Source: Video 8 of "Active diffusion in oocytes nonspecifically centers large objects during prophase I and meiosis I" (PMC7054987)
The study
The authors inject inert oil droplets and beads into mouse oocytes, and run 3D simulations, to test how the actin cytoskeleton affects the position of large objects in the cytoplasm during prophase I and meiosis I.

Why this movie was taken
It is the drug-treated counterpart of a movie of an untreated oocyte in meiosis I. An oocyte from an OF1 mouse was injected with a droplet of Fluorinert FC-70 oil while in prophase I, then allowed to resume meiosis in cytochalasin D (Cyto D, 1 µg/ml), which depolymerises actin filaments. Single panel, transmitted light, no fluorescent marker. The droplet is not labelled in the frames; it is presumably the large, round, sharply outlined object. One frame every 20 min; the printed clock runs from 00:00 to 18:20 h, although the caption says 14 h. In the matching figure the first frame is nuclear envelope breakdown; whether the movie clock starts there is not stated. Scale bar 10 µm.

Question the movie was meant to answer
When actin filaments are depolymerised during meiosis I, does the droplet's position in the oocyte change over time, and if so, how?

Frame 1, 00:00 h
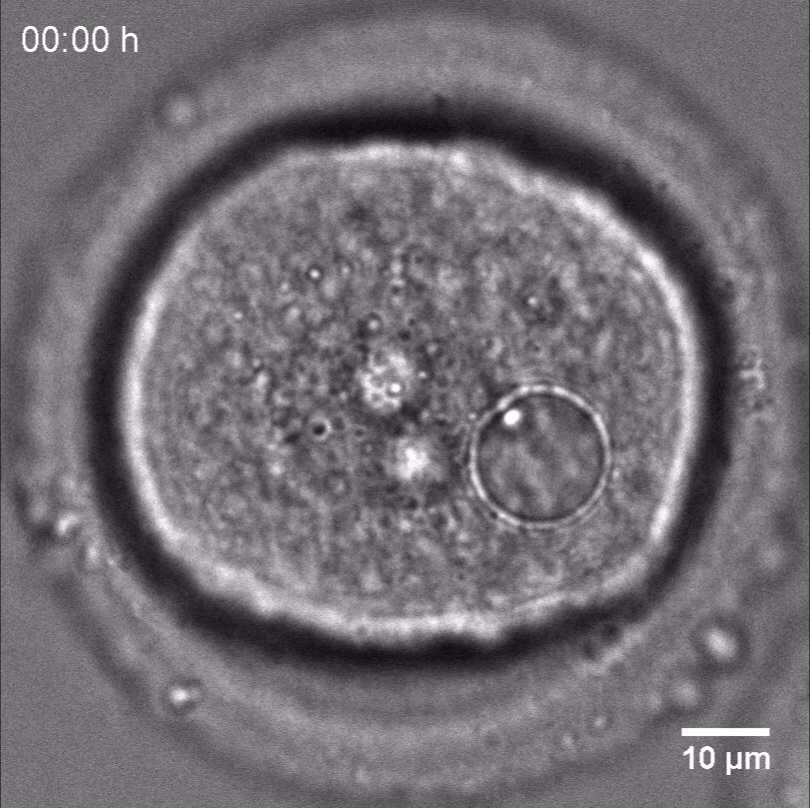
This is a mouse oocyte inside its zona pellucida, carrying an inert oil droplet, presumably the smooth sphere about 16 µm across. The oil has no known motors or binding sites of its own, so its position should report forces from the surrounding cytoplasm. In untreated growing oocytes, other work shows that actin and myosin stir the cytoplasm and carry the nucleus from the periphery to the centre, which fails without the actin nucleator Formin 2 (PMC9424315). In meiosis I, Spire and Formin 2 build the actin network used for spindle movement and are also needed for polar body extrusion (PMC3128265). Cytochalasin D blocks filament barbed ends and removes this machinery but should leave microtubules, so the test is whether the droplet still moves, and where.

The droplet now lies off-centre, about 16.5 µm from the middle of the oocyte, roughly half a cell radius, with cytoplasm still separating it from the nearest cortex. No nucleus or nucleolus is evident and no polar body is visible, which fits a cell around or after envelope breakdown, though a nucleus could lie outside this focal plane. Two bright granular patches near the centre may be organelle clusters; a similar pair starts the untreated counterpart, so they probably belong to this stage rather than to the drug. Without a marker, neither can be called the spindle.

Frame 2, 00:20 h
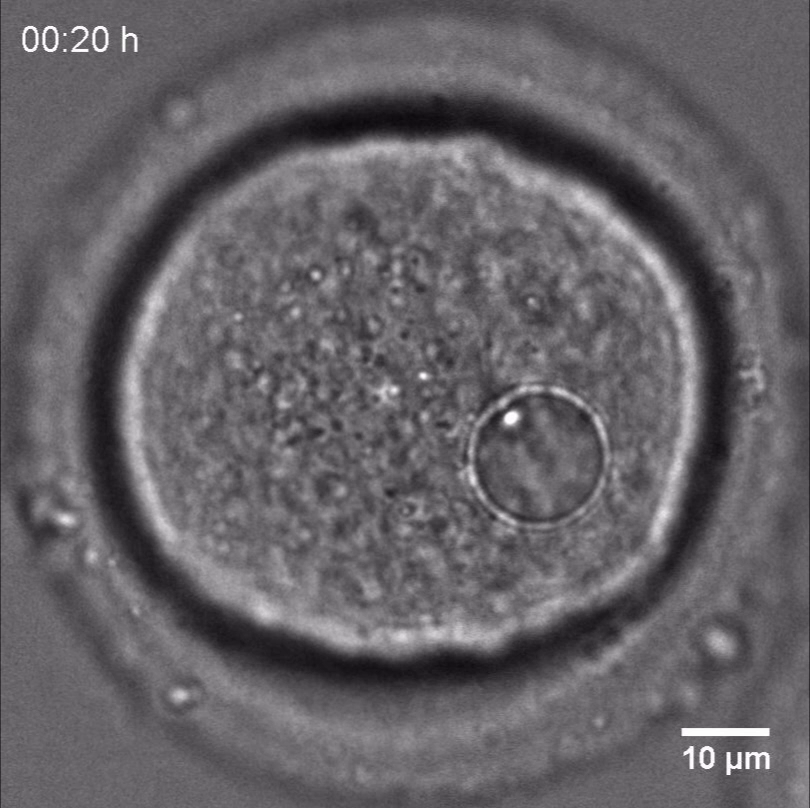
The cytoplasm is not carrying the oil droplet anywhere yet: over 20 min its centre shifts by only about 0.2 µm, with the same gap to the nearest cortex, as expected if the actin machinery that would push it is disabled. Several granules toward the opposite side also keep their places. In untreated oocytes, actin- and myosin-driven stirring displaces such vesicles within minutes, so this stillness probably reflects loss of active mixing, although one interval cannot exclude slow drift.

The oocyte does reorganise its centre: the two bright granular patches are gone, replaced by scattered granules. Because the droplet rim and nearby granules remain sharp, a large focus shift is unlikely; the clusters probably dispersed or moved out of plane. The untreated counterpart loses a similar pair in the same first 20 min, so this change does not need the drug and may go with nuclear envelope breakdown, although no envelope is visible. The oocyte also looks rounder, widening by about 2 µm along its short axis, possibly as its cortex relaxes.

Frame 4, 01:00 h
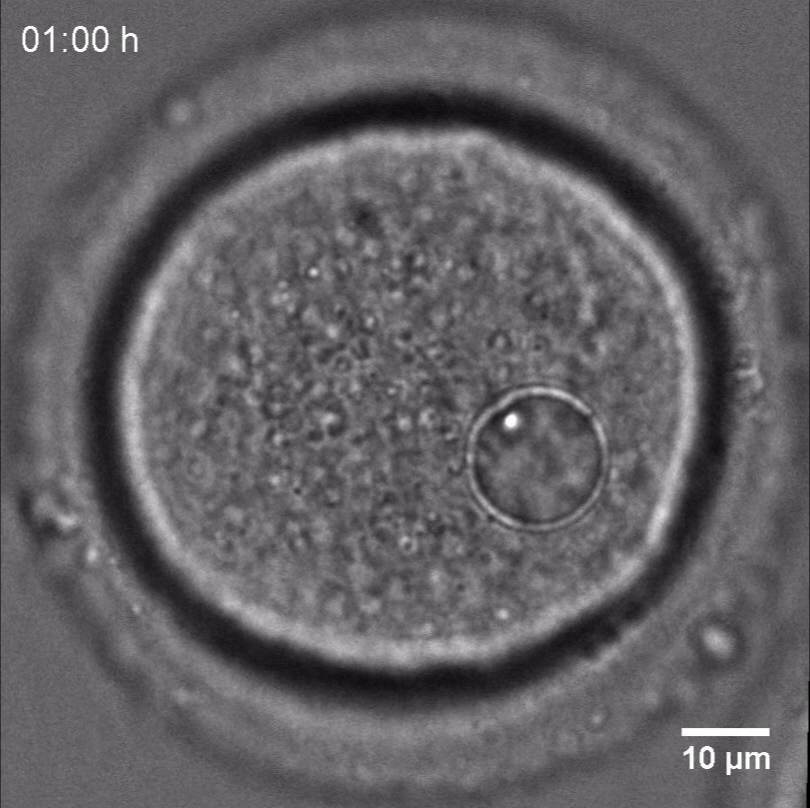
The oil droplet still feels no net push: over another 40 min it stays off-centre, within about 0.2 µm of where it was, still separated from the nearest cortex by cytoplasm. With actin filaments depolymerised, a droplet this large should barely diffuse in crowded cytoplasm, so holding its place needs no anchor. An hour is early in meiosis I, however, and slow drift remains possible.

The cytoplasm is not frozen. A few granules, such as the cluster beside the droplet, stay put, while finer ones around the centre are rearranged. Much of this is probably passive: the cell contents spread along the short axis as the oocyte rounds, which moves granules by several tenths of a micrometre. Local thermal motion or microtubule motors could add to it, without moving the droplet.

The oocyte keeps rounding up. Its short axis gains roughly another 2 µm, to about 62 µm, while the shallow dents in its outline smooth out. Weakening of the cortical actin by the drug may let internal pressure even out the surface, though slight swelling or recovery from injection would look similar.

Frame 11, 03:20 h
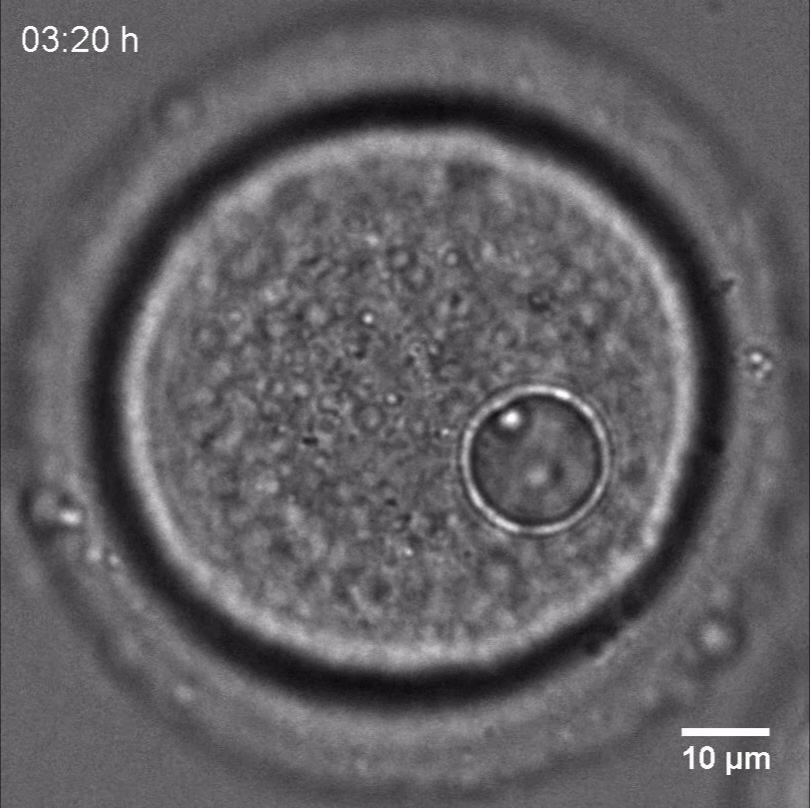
The oil droplet remains parked. Over another 2 h 20 min its centre moves by about 0.2 µm, and it still lies 16 µm from the middle of the oocyte, so the drug-treated cytoplasm is delivering no strong push in the image plane. The untreated counterpart differs sharply: its droplet closes from about 15 to 9 µm from the centre in its first 3 h. Here the rim looks thicker and brighter, but a particle on the zona sharpens too, so this is mainly a small focus change, not droplet growth.

Several individual granules also hold their positions: one bright granule above the centre and a dark one to its side stay put for roughly the last two hours. That supports the loss of long-range, actin-driven mixing once the early rounding is over. The remaining cytoplasm is probably crowded enough to hold large organelles nearly still without an actin mesh.

The rounding has largely levelled off, with only the shallow corner near the droplet softening. No spindle can be identified and no polar body has formed, so microtubule activity cannot be judged here.

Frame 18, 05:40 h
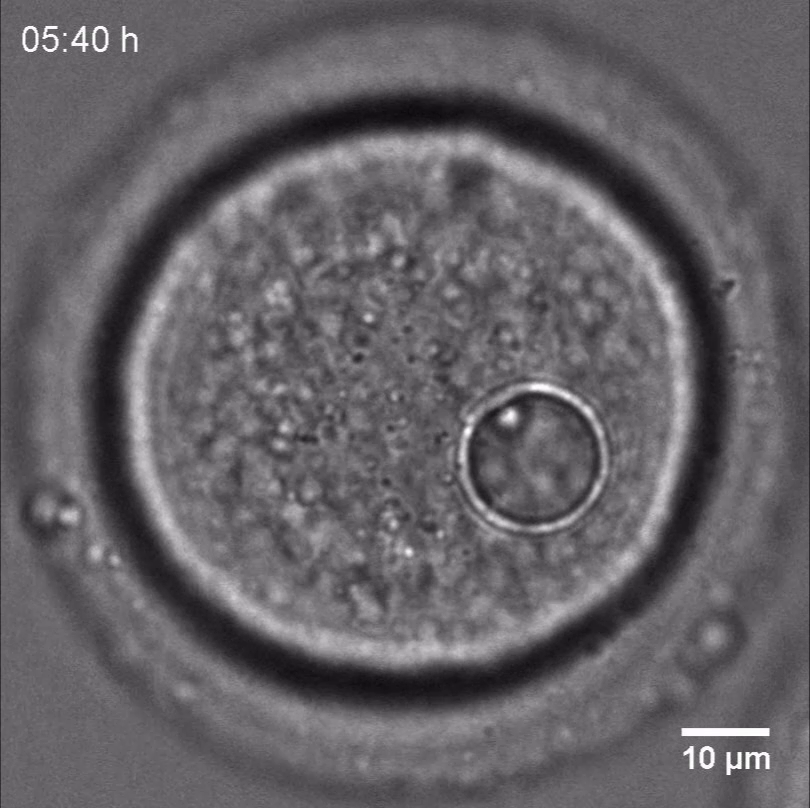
The drug-treated oocyte lets its oil droplet creep rather than travel: over these 2 h 20 min the centre shifts about 0.3 µm inward, in small steps that share one direction, so this is slow drift and not jitter. The gap to the nearest cortex stays near 8 µm because that cortex draws in as well, and the whole cross-section shrinks by about 2%. Small organelles are nearly static, since the bright granule above the centre and a short dark row of granules to its side have held their places. The granular pattern also persists from one 20-min frame to the next much better than in the untreated counterpart, which points to loss of mixing throughout the cytoplasm rather than a tether on the droplet alone.

The middle of the oocyte gradually looks smoother, with fine dark granules, while coarser ones surround it. A microtubule spindle assembling there could exclude organelles, and the drug should allow that, but the zone has no clear spindle outline. A slight focus change could contribute, as the droplet's interior pattern also alters. No polar body has formed, though in mouse oocytes it would usually be too early for one.

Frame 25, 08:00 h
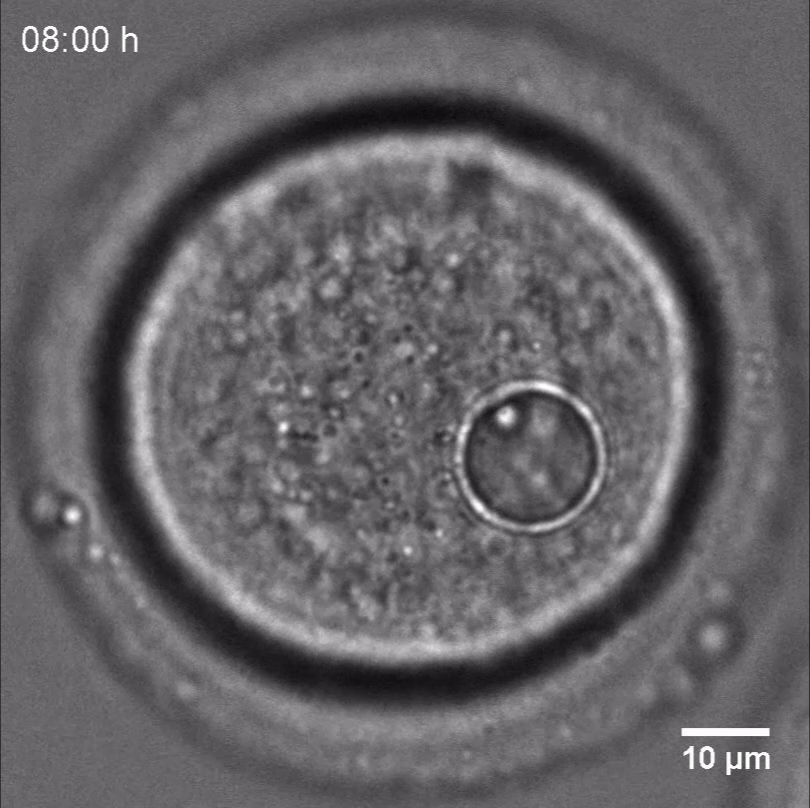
The oocyte still moves its oil droplet only by slow creep: from 05:40 to 08:00 the centre drifts about 0.4 µm further inward, to 15.2 µm from the middle of the cell, while the gap to the nearest cortex is unchanged. The cross-section shrinks by almost another 2%, so part of this drift is probably the cell drawing in around its contents. The short dark row of granules on the opposite side and a bright granule below the centre persist, so no streaming carries the surroundings along. A nearly immobile cytoplasm, rather than balanced opposing flows, remains the simplest explanation.

The smoother central zone that I linked to a possible spindle now contains scattered, rounded granules, which weakens that idea. They may have drifted in by local motion, but particles on the zona also sharpen or fade, so a small focus change probably accounts for much of this.

The cortex shows no bulge or furrow, and no polar body is visible. In untreated mouse oocytes extrusion averages about 8 h after envelope breakdown (PMC8077531), so its absence is not yet decisive, though loss of actin should block both spindle migration and cytokinesis.

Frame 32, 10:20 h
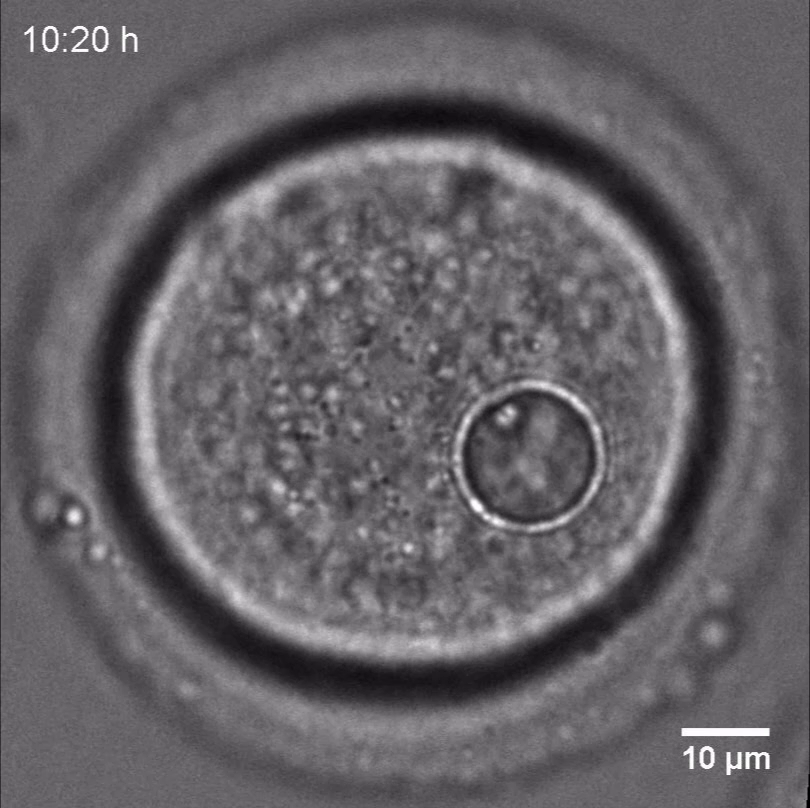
The oocyte barely shifts the oil droplet: its inward creep slows to about 0.1 µm between 08:00 and 10:20, and it remains off-centre with the same cytoplasm between it and the nearest cortex. The droplet's rim also stays sharp and of constant size, so large movement along the optical axis is unlikely. That matters because FC-70 is nearly twice as dense as water and could sink; either the cytoplasm is stiff enough to hold it, or it settled before the movie began.

The bright granule below the centre and the short dark row keep their places. Nearby granules brighten and fade without a consistent direction, which suggests small focus changes or local jiggling rather than streaming. A round body nearly 4 µm wide becomes clear by about 09:00, between that bright granule and the cortex. It could be a vacuole or another inclusion entering focus.

No polar body or furrow is visible. Even if the clock starts at envelope breakdown this is not decisive, because the untreated counterpart extrudes its polar body only between 12:20 and 12:40 on its own clock. Actin loss, delay or arrest would all look the same here.

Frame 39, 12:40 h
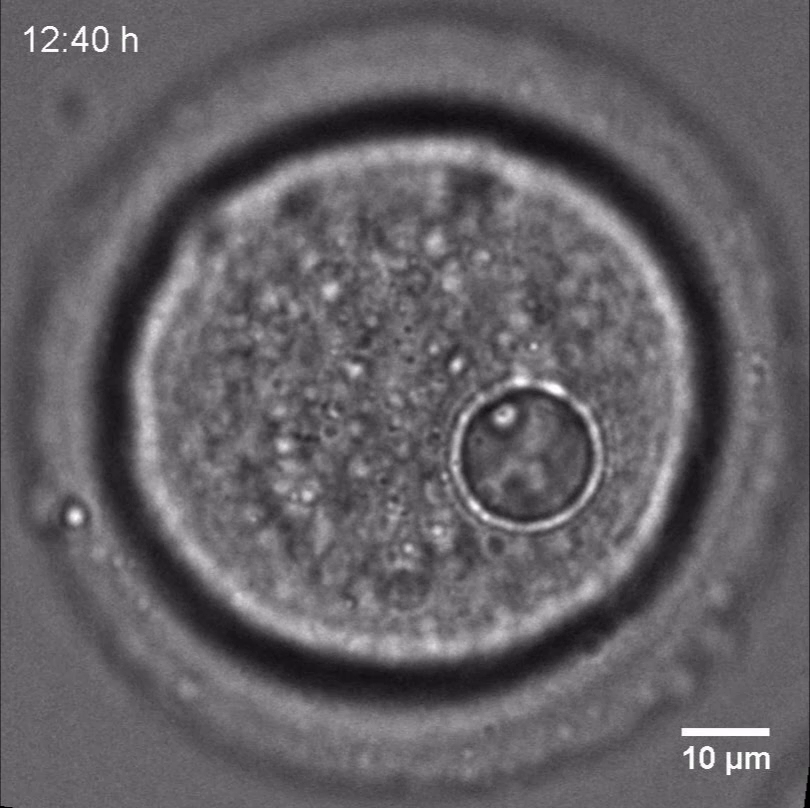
The oocyte still lets its oil droplet creep but does not relocate it: from 10:20 to 12:40 the centre drifts about 0.3 µm inward, to 14.7 µm from the middle of the cell, with about the same gap of cytoplasm to the nearest cortex. Nearby organelles are nearly static. A granule between the droplet and the oocyte centre becomes much brighter yet barely moves, and the bright granule below the centre holds its place. Such brightening in place points to small focus changes or slight vertical motion, rather than transport. The round body near the cortex looks larger, about 5 µm wide, while the droplet's own diameter is unchanged.

The cortex changes locally. On the side opposite the droplet, a slight flattening already present at 10:20 deepens gradually into a corner with a small notch, beside a dark patch. An actin-poor cortex may simply yield there, but without markers I cannot exclude a spindle-related change or slow loss of cell health. The untreated counterpart has a polar body by 12:40; this oocyte shows neither furrow nor polar body, as expected if actin is needed for that division, though its meiotic stage is unknown.

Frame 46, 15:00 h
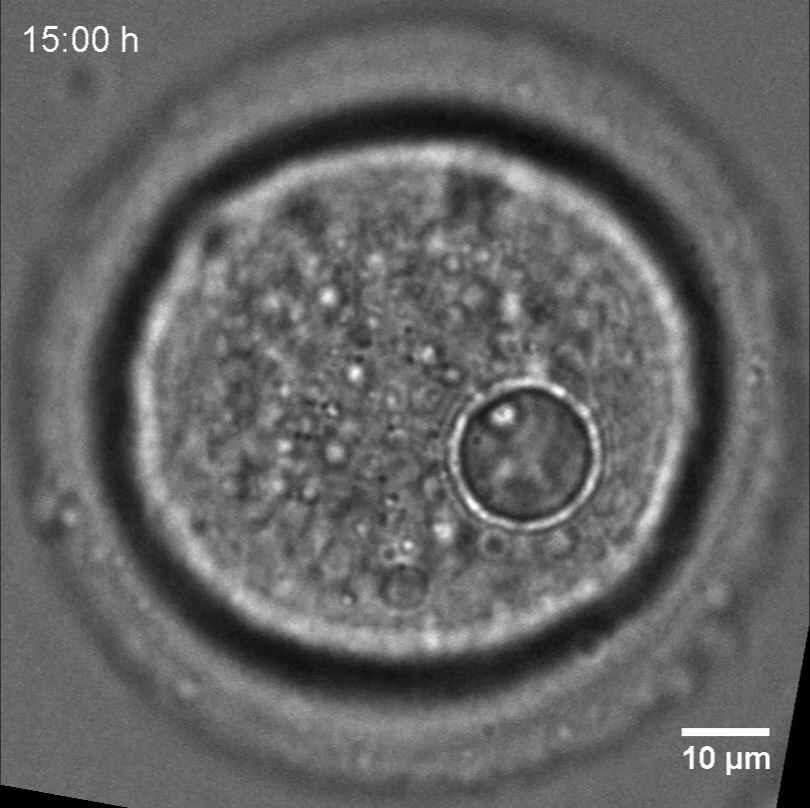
The oocyte still does not reposition the oil droplet: from 12:40 to 15:00 its centre creeps by about 0.2 µm, and the same band of cytoplasm separates it from the nearest cortex. Organelles around it confirm the lack of bulk flow. A bright granule above the centre and a small ring-like body touching the droplet's flank stay in place, while the bright granule between the droplet and centre fades and others appear nearby without a shared direction. The round body near the cortex sharpens and widens slightly, to about 5.5 µm, almost without shifting sideways. The droplet's apparent diameter does not grow with it, so the body is either swelling, as a vacuole would, or moving vertically into focus. The tilted blank corners show that the frames were turned by about 10° to keep the oocyte in register, so whole-oocyte turning is hidden, but not movement of the droplet within it.

The flattened cortex opposite the droplet persists without deepening into a furrow, and no polar body forms. That makes it more likely a passive deformation of an actin-poor cortex than failed cytokinesis, though declining cell health remains possible.

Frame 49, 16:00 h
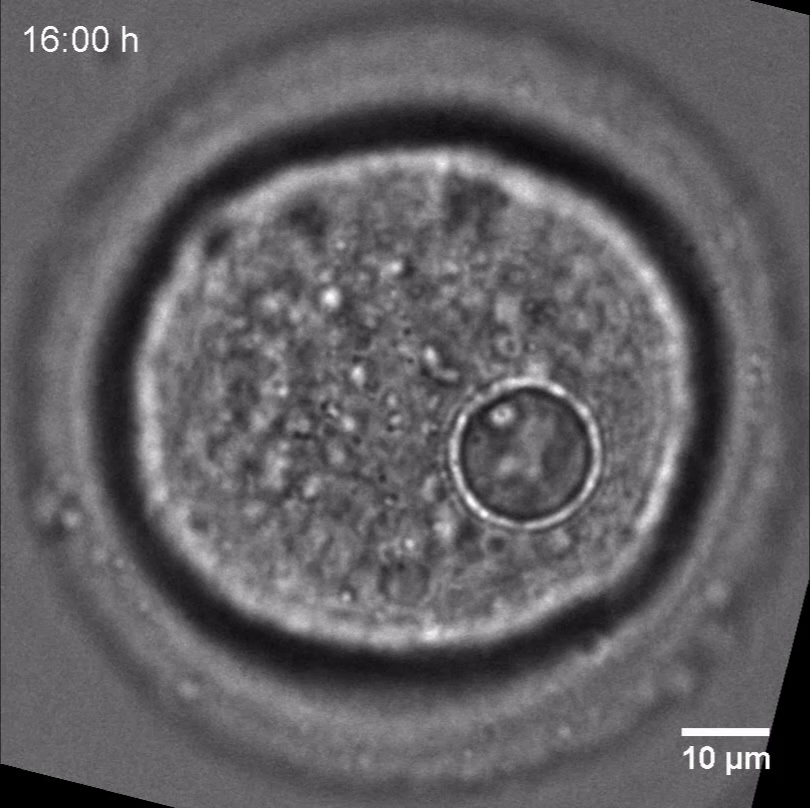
The oocyte still applies no net force to the oil droplet: from 15:00 to 16:00 its centre shifts by less than 0.1 µm, and the gap to the nearest cortex is unchanged. The bright granule above the centre also holds its place. Between the droplet and the centre, two neighbouring granules become a clearer, elongated pair by 15:40, and a small ring sharpens above the droplet. Nearby granules fade without travelling, so slight focus change or local jiggling is likelier than transport.

The blank corners tilt by about 4° more, but the tilt had already been nearly that large at 14:40, so the oocyte is rocking by a few degrees rather than turning steadily. Particles on the zona keep their places relative to the oocyte, so cell and zona probably move together, which is not cytoplasmic streaming.

The cell narrows faster than before. The cortex near the droplet looks slightly more indented, the short axis is about 1.4 µm shorter and the cross-section loses nearly 3% in this hour. A weakened cortex or shrinkage could explain this, but there is no furrow or polar body.

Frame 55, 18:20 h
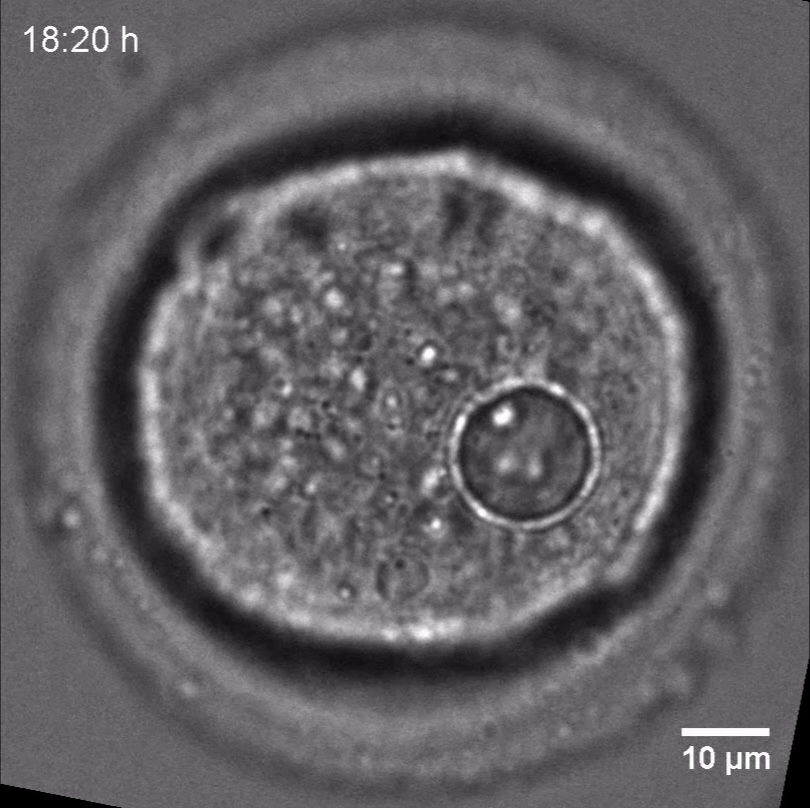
The drug-treated oocyte ends the movie with its oil droplet still off-centre, about 14.4 µm from the cell's middle against 16.5 µm at the start. Since 16:00 the droplet has shifted by less than 0.1 µm although the cell keeps narrowing, and the bright granule above the centre also stays. The granule between droplet and centre brightens by 18:20 without travelling. A cytoplasm that hardly pushes and does not stream explains this best. The untreated counterpart brings its droplet from about 15 to 4 µm from the centre within 8 h, so actin loss is the likely cause, though each movie shows one oocyte.

The cortex is less stable. The dent near the droplet becomes a concave notch, another opens on the far side, and the outline grows more angular as the cell narrows by roughly 1 µm. Uneven yielding of an actin-poor cortex, shrinkage or declining health could each cause this. No polar body separates, consistent with failed actin-dependent division, though meiotic stage is unknown.

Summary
Cytochalasin D disables the actin filaments that, with myosin, normally stir the oocyte's cytoplasm and drive spindle migration and cytokinesis. The oil droplet reports what force remains. Two central organelle clusters disperse or leave the focal plane by 00:20, as a similar pair does in the untreated counterpart, so this is not a drug effect. The oocyte rounds up over the first hour, its short axis growing from about 57 to 62 µm, and its contents stretch with it. Most organelles then stay nearly still, keeping their pattern between frames far better than in the untreated oocyte.

The droplet stays off-centre throughout. It creeps inward at roughly 0.1–0.2 µm per hour until about 15:00, then almost stops. The nearest cortex retreats similarly, so the gap of cytoplasm stays near 8 µm.

The cell's cross-section shrinks by about 7% from 01:00 to 15:00 and by nearly 6% more by 18:20. The far cortex flattens gradually and is notched by 12:40, and notches open or deepen by 18:20. No polar body appears, whereas the untreated counterpart has one by 12:40. This is consistent with actin loss, although delayed meiosis or failing health would look similar and no spindle can be identified.

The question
No substantial relocation occurs. The droplet remains off-centre, about 16.5 µm from the oocyte's middle at 00:00 and 14.4 µm at 18:20, a steady inward creep of about 2 µm, far too little to centre it. In the untreated counterpart, the droplet goes from about 15 µm to 9 µm by 03:00 and 4 µm by 08:00. Shrinkage of the cytoplasm, as judged from granules between 03:20 and 15:00, accounts for roughly half of the treated droplet's movement in that period. The rest may come from the retreating cortex, residual weak forces or incomplete actin loss.

The movie clearly answers what happens in this oocyte's image plane. It only partly answers why: motion along the optical axis is poorly constrained, actin loss is not shown, and the comparison rests on one oocyte per condition.

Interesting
1. A bright spot within the droplet's outline stays within about 10° of the same angle from 00:00 to 18:20, even while the frames are turned by 10° or more to keep the oocyte in register. It is therefore not an optical effect fixed to the microscope. If it marks the droplet, the droplet barely rotates within the cell, suggesting little shear around it. Confidence is moderate, since the spot could be a granule above the droplet. Z-stacks with a bead-marked droplet would test this.

2. Dark patches beneath the cortex, away from the droplet, appear by 03:20 and persist; another is present at the far notch by 12:40. They could be organelle aggregates or places where the cortex yields. Confidence is low to moderate. Membrane, mitochondrial and ER dyes, plus live actin labelling and drug washout, could separate these.

3. A round body near the cortex is clear by about 09:00, just under 4 µm wide, and about 6 µm wide by 18:20, while the injected droplet's diameter is constant over those hours. A swelling vacuole, signalling declining health, fits this better than a satellite oil droplet, though vertical motion into focus could mimic growth. Confidence in its presence is high, in its identity low. A fluid-phase dye, labelled oil, viability dye and uninjected treated oocytes would help.

